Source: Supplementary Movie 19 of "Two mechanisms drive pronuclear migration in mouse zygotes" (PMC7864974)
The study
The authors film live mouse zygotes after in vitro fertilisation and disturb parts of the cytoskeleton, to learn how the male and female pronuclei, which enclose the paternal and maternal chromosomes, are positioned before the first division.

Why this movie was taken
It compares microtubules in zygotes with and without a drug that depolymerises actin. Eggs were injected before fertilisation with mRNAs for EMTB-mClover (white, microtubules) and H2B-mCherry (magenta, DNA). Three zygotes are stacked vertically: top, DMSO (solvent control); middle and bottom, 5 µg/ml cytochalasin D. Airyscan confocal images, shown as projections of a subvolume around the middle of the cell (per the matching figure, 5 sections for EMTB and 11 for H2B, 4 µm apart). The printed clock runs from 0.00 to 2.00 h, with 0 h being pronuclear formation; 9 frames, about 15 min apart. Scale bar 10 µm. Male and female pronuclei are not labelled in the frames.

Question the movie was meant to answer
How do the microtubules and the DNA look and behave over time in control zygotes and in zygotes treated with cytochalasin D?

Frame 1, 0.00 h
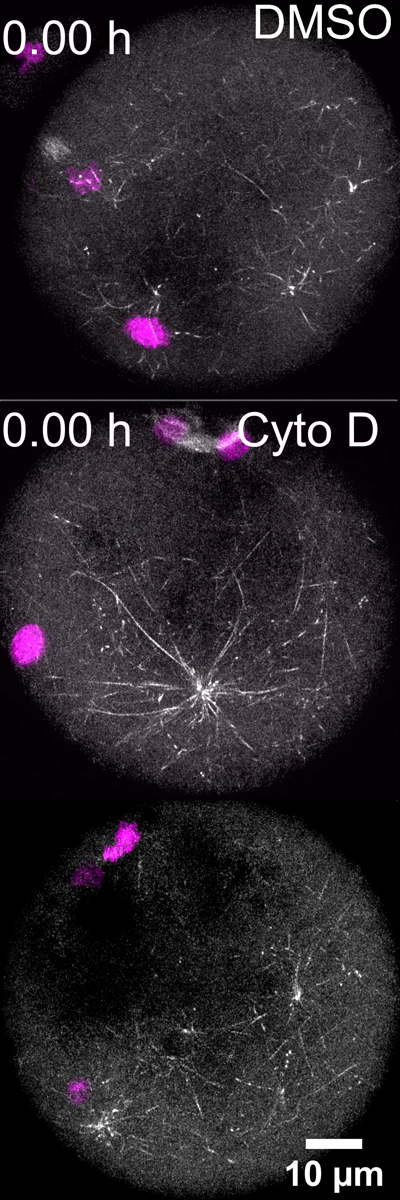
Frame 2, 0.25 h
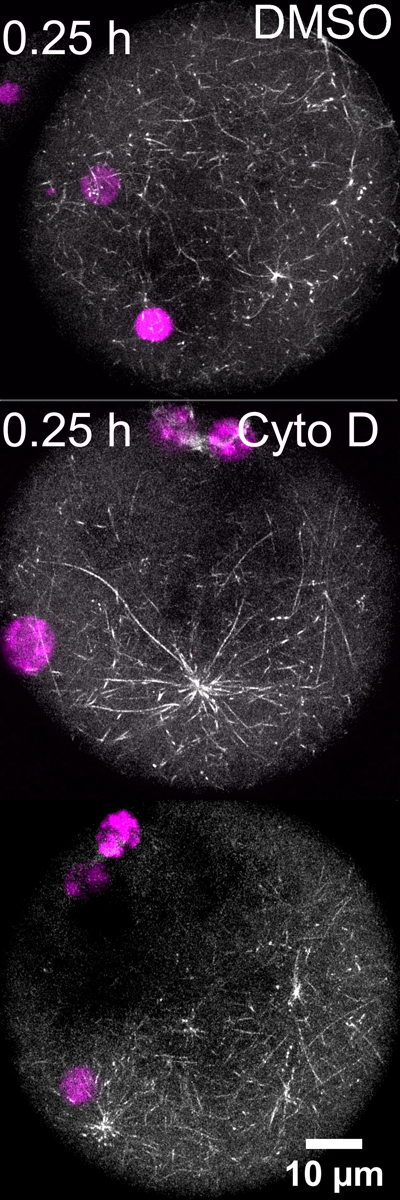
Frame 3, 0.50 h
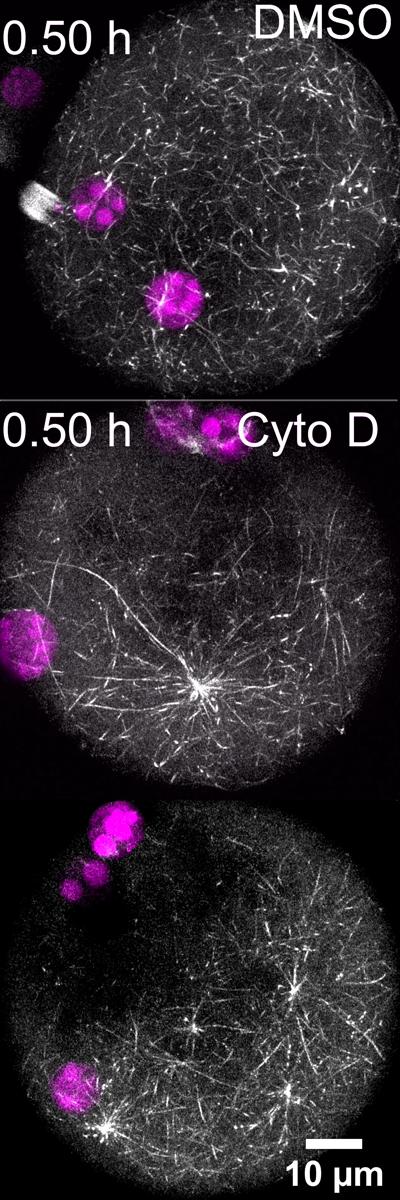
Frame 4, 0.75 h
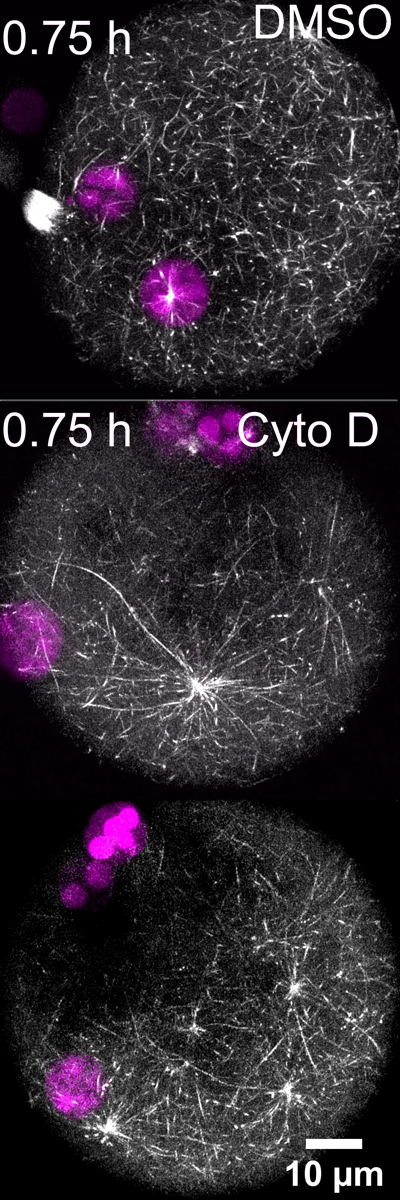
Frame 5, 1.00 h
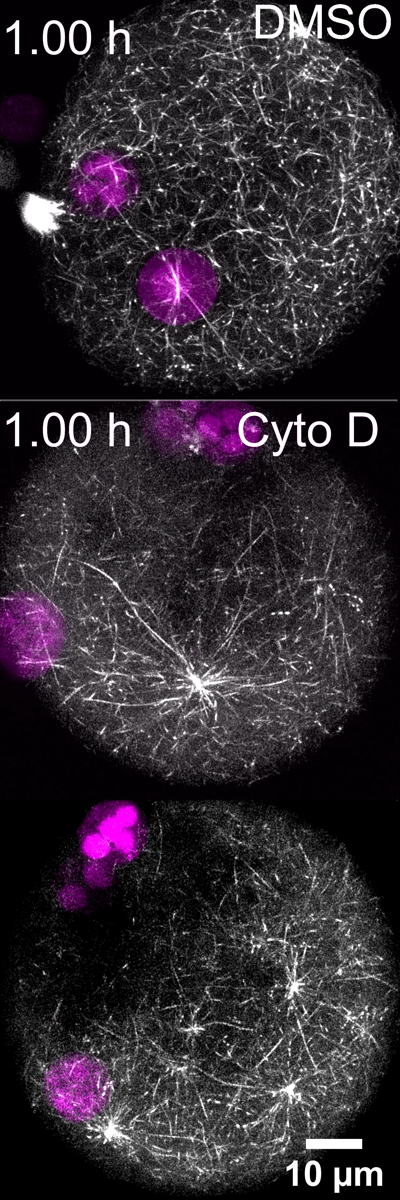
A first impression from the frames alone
Most of the inward travel comes before the pronucleus has a bright aster. Seen: the largest inward step falls between 0.25 and 0.50 h, when only a small microtubule focus lies at or over the pronucleus. The bright aster appears at 0.75 h, after which the pronucleus creeps about 1 µm per interval. Both solitary pronuclei in cytochalasin D stay cortical. Inference: an early actin-driven phase may push the pronucleus off the cortex, with microtubules contributing a slow later phase. The small early focus leaves a microtubule role possible.

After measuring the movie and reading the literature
Sperm-derived nucleus moves in before microtubules build up
In newly fertilised mouse eggs the nucleus carrying the father's chromosomes makes a fast inward trip in the first half hour, before a bright microtubule star sits on it, which is the two-step movement that the source paper itself reports and explains.

After fertilisation the paternal chromosomes are enclosed in a pronucleus at the edge of the mouse egg and must reach the middle. The first reader saw the control pronucleus make its biggest inward step before a bright microtubule aster sat on it, and guessed that actin pushes first and microtubules help later.

What this movie cannot test comes first. Cytochalasin D blocks both phases, so cause is not shown here, and an aster outside the imaged volume cannot be excluded.

The step is real in this zygote. The male moves inward 2.0 and 6.2 µm in the first two 15-min intervals and at most 1.4 µm in each later one; two thirds of its travel is over by 0.50 h. The female makes no such step, and a small shared angular shift is not radial. The microtubule peak rises from about 100 to 149 at 0.50 h and 215 at 0.75 h, but a weaker focus is there from 0 h and brightness later falls, so 'appears' means 'becomes bright'. Both solitary pronuclei in cytochalasin D stay put; the figure labels the middle one male, the bottom one is inferred.

Fast-then-slow travel occurs in 5 of 5 control zygotes across five movies. The fast step precedes a bright aster at the pronucleus in 2 of 2 where both are labelled; in Movie 14 the male ends its 10.6 µm step 16.5 µm from the aster. The fast step survives nocodazole in 2 of 2 zygotes. Blocking Rab11a, which recruits the actin nucleators, cuts 0-0.5 h travel from about 11.3 to 6.0 µm, and to 3.8 µm with nocodazole, one zygote each. Two measurements blur the picture: the largest step is sometimes 0-0.25 h, and one nocodazole male still moves 5 µm at 0.5-0.75 h.

The paper supplies the cause: a fast phase of 0.38 µm/min, slowed 61% by a formin-blocking fragment and by laser cuts behind the pronucleus, spared by nocodazole, then a microtubule- and dynein-dependent slow phase. It adds that the flattening fertilization cone gives the first push and that the slow phase also needs actin. Its model figure draws this order.

One detail stays open: the pronucleus may run into a focus already present, in 2 of 2 zygotes, in projection. The finding is confirmed, and it is the paper's own headline result.

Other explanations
1. Early microtubule pulling by the focus seen ahead of the pronucleus at 0 h: under 5% as main driver. For: the focus lies inward and they overlap by 0.5 h; dynein inhibition has p = 0.02 in 0-0.5 h; in Movie 20 the male moves another 5 µm at 0.5-0.75 h in nocodazole, so the phases are not sharply separated in time. Against: the fast step survives nocodazole in 2 of 2 zygotes and in the paper's 39; pericentrin removal does not alter migration.

2. Projection, drift or cell rotation: under 5% as the whole explanation. For: 2D, one cell, a small shared angular shift. Against: the radial step is male-specific and the cell circle steady; repeats in 4 of 4 movies; 3D tracks of 53 zygotes.

3. Aster brightness time course shaped by focus, coarse sections or EMTB accumulation: about 30% as a contribution. Untested; no z-stack is available. It would change when the aster looks bright, not the movement.

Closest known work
PMC7864974 (source, opened): same movement, order and mechanism, with perturbations and 3D tracks. Nothing in the main observation is left as new. In the text read it does not discuss the aster at the male pronucleus in this zygote.
PMC4725770 (Chaigne 2016, opened, passages read): nearest other paper; actin-dependent coarse centring of pronuclei in mouse zygotes, blocked by cytochalasin D, with more actin between pronucleus and cortex before migration. Differs: no fast launch followed by a slow microtubule phase in those passages.
PMC7072840 (review, opened for mouse/mammal/fertilization cone): only a reference matched; adds nothing here.

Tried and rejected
A check read the wrong folder: my script matched /data/other15, a movie I had not opened through open_other_movie, and with Movie 20 the limit of five was already used. That output is not used as evidence; Movie 20 was rerun by name.
Variable-threshold tracks in other movies let the segmented area jump; replaced by fixed thresholds and distance to a fitted centre.
In the main movie the female area shrinks after frame 5 while the nucleus grows, so only early female frames are relied on; the bottom cytochalasin D pronucleus is small at frame 1 and may be partly out of plane.
In Movie 14 the automatic focus at 0 h is a different spot from later frames, so that focus distance is not used.
Movie 16 has no DNA label. Four searches found no other paper with the same two-phase result.
My first report counted movies unclearly; corrected here.

